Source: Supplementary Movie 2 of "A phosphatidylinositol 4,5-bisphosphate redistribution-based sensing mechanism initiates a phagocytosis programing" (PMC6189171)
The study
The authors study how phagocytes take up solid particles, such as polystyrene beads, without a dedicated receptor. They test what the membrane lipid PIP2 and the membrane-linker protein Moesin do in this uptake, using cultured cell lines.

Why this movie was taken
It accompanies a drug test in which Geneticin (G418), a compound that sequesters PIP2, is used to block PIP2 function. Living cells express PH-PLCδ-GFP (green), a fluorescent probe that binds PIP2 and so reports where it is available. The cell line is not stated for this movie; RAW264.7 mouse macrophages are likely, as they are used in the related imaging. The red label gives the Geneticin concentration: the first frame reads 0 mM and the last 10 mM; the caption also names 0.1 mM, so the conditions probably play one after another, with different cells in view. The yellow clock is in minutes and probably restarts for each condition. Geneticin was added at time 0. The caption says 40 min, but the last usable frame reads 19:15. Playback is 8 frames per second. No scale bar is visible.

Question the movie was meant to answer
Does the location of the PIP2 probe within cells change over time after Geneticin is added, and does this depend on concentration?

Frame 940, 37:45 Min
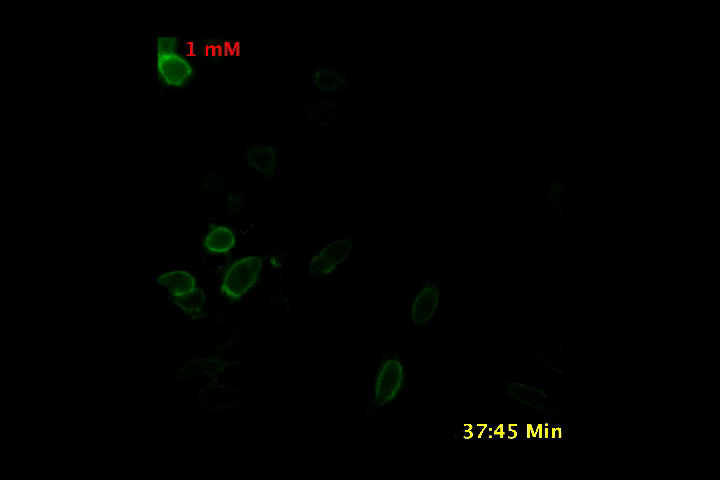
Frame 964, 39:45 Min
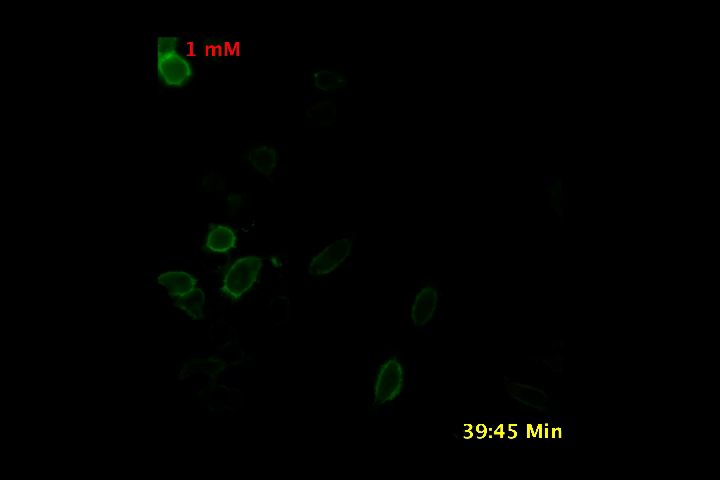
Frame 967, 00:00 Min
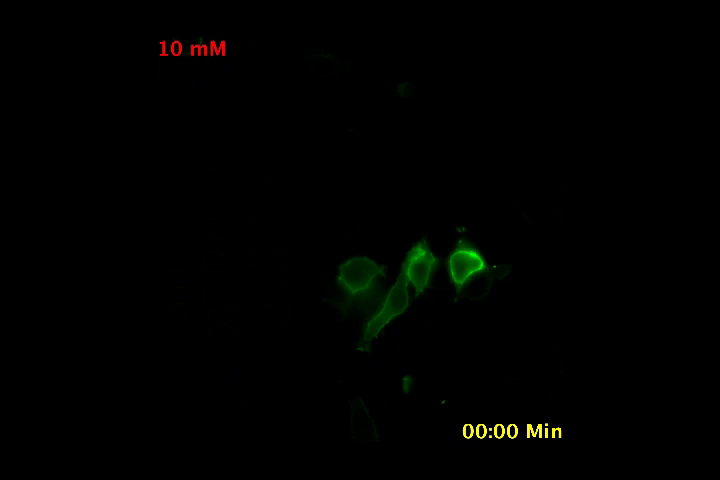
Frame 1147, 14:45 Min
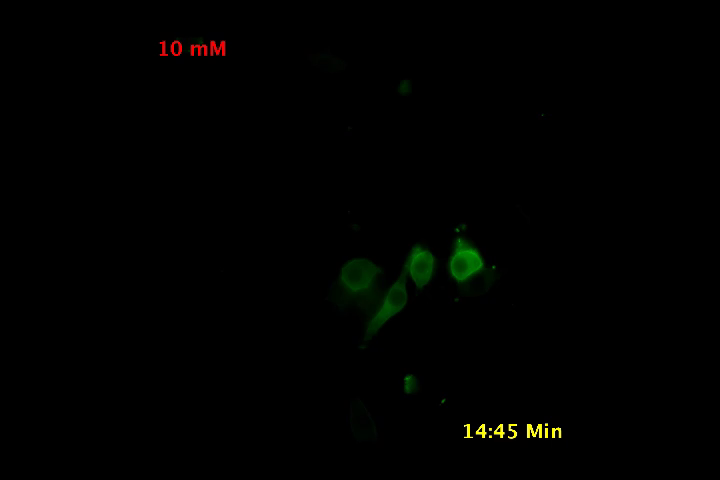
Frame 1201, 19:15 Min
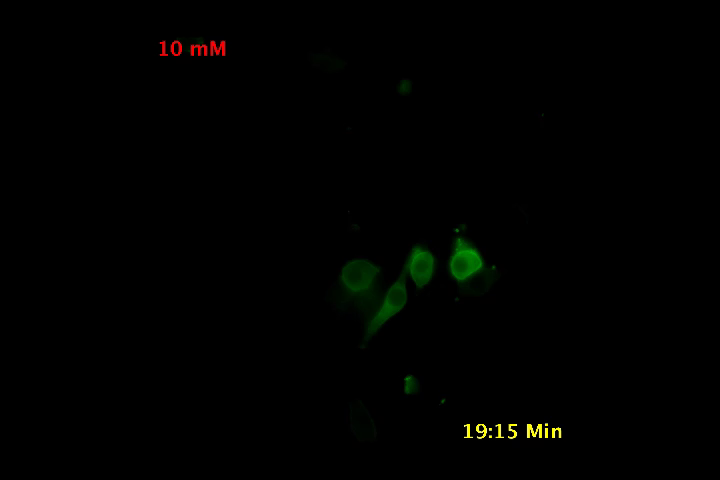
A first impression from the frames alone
PH-PLCδ-GFP leaves the plasma membrane within minutes at 10 mM, with no long lag. Seen: rims are already weaker by about 02:00 and most of the contrast is gone by about 07:45, in cells that differ in shape and brightness. The faint cell changes from a ring to an evenly filled shape. Known: Geneticin is polycationic and usually crosses membranes poorly, so slow endocytic entry should cause a delay. Inference: the drug may enter through a conductive pathway or leaky membrane, or it may act from outside on a surface receptor or PLC, with IP3 pulling the probe off. The long cell already has fairly full cytosol at 00:00, so the first frame may not be a true pre-drug state.

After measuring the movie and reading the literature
High-dose Geneticin gradually loosens a membrane-lipid probe
In one field of cells given 10 mM Geneticin, a fluorescent marker of the membrane lipid PIP2 shifted from the cell edge into the cell body, detectably faster than in control cells by about 3 minutes in 3 of 6 cells and by 15 minutes in all 6, which is the effect the authors made the movie to show.

PH-PLCd-GFP marks the inner face of the plasma membrane by binding PIP2. The first reader saw it leave the edge within minutes at 10 mM Geneticin and asked how a polycation could act so fast.

What fails first. The drop by 02:00 cannot be credited to 10 mM: 1 mM cells lose as much from 00:00, and from minute 1 to 2 the groups overlap. 'Most contrast gone by 07:45' holds in one of three usable edge profiles, the triangular cell, plus the faint cell by eye; compact and round lose about a third. A sixth, dim cell keeps a weakened rim to 40 min. There is no pre-drug frame, and the 10 mM cells start with low contrast.

What stands. Measured from minute 1, rim contrast falls below 11 control cells in 3 of 6 cells at 3 min, 4 of 6 at 7.75 min and 6 of 6 at 15 min. Centre signal rises in 5 of 5 named cells by 15 min and falls in 11 of 11 controls, so the probe moves inward and is not just bleached. One control near black was set aside because it was brightening; it falls too. Retraction contributes in the compact and long cells, but the triangular cell loses its rim at constant area. Debris stays compact, against gross defocus.

So a real redistribution develops over about 3-15 min, unevenly, in one field. A delay of many minutes is excluded for four cells; a lag of a minute or two is not.

The cause is untested. Reduced access of the probe to PIP2, the drug's intended use, is the best account. Channel entry or leak, PLC activation with IP3 release, and injury at high dose fit too. Calcium, IP3, drug entry, z-position and viability were not recorded, and no file here can supply them. The timing disfavours slow endocytosis as the only route in those four cells, and says no more.

The source paper states the effect and cites this movie. Supplementary Fig. 4b scores it as about 60% complete, 30% partial and 10% none at 10 mM, which already covers the uneven response. Fig. 3f shows the matching uptake block. The other movies are a reconstruction and an animation, so nothing repeats. In yeast, hours of neomycin left the same probe on the membrane; G418 entry through nonselective channels is already proposed. Only a rough time course in six cells is new. Score low.

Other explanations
1. Action from outside through a receptor or PLC, with IP3 pulling the probe off (about 15%). For: PH-PLCd also binds IP3 (established). Against: loss persists to 40 min; receptor IP3 signals are often transient (established, not decisive). Untested.
2. Toxic, osmotic or energy injury at a very high dose lowering PIP2 (about 10%). Not excluded; no viability marker.
3. Retraction and thickening of cells (about 10% as main cause, contributing in more). For: area falls in compact (1391 -> 1129) and long (1508 -> 1160) by 7.75 min; edges move inward. Against: triangular cell loses most contrast at constant area (882 -> 888).
4. Focus, bleaching, encoding (about 5% as main cause of the later change; likely to explain much of the first minute). For: a brightness jump at ~10:45 in the 0 mM clip lowers the rim measure, so imaging state matters; start-up changes in all clips. Against: no such jump at 10 mM; 0 mM cells dim to 0.48-0.68 by 7.75 min yet their rim measure does not fall in 5 of 6 and falls only to 0.95 in the sixth. Dimming near black can itself raise the rim measure at 0 mM, so the 1 mM cells (total 0.88-0.94) are the fairer control.

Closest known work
Nearest: PMC6189171 (opened), the source: same movie, same claim, endpoint scoring. Left as new: only a rough time course in 6 cells of one field.
PMC9569482 (opened): yeast, neomycin 5 mg/mL for 5 h; PH-PLCd1-GFP stays at the membrane, lost more only where PIP2 is already reduced. Same probe and drug class, opposite outcome, different organism. It cites Wang 2005 (not opened) for the probe protecting PIP2 from neomycin.
PMC12270916 (opened): labelled neomycin binds exposed PI4P and is internalised; blocking endocytosis cut uptake but did not protect. Bears on route; different drug, no PIP2-probe kinetics.
PMC8808171 (opened): G418 uptake reduced by nonselective TRPC blockers; channel entry is an existing proposal. No minute-scale imaging.
PMC2755470 (opened): compares PIP2 probes and discusses IP3 effects on PH-PLCd; no neomycin passage found.
PMC3161991 (opened): PH-PLCd1-GFP in fibroblasts, different stimulus; not informative.

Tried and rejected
Ray-based rim/centre values from 00:00 gave misleading results for irregular cells (compact 1.00 -> 1.05, long nearly flat, 1.56 -> 1.45 by 7.75 min), and on that scale the centre also rose early in 4 of 5 1 mM cells; I therefore normalised to 1 min and compared with controls. Lag-exponential fits were unstable. The triangular value at 15 min (0.51) and the long-cell line in a check were discarded because the peak position jumped or the profile was flat. Dim cells near black (1 mM m345, 10 mM bottom) are unreliable for kinetics; dropping m345 favours my reading and is stated. Zero measured drift may be dominated by a fixed pattern. The given end time of 19:15 is wrong: the clock runs to 40:00. Ten searches found no minute-scale PH-PLCd-GFP series after Geneticin; open papers only.

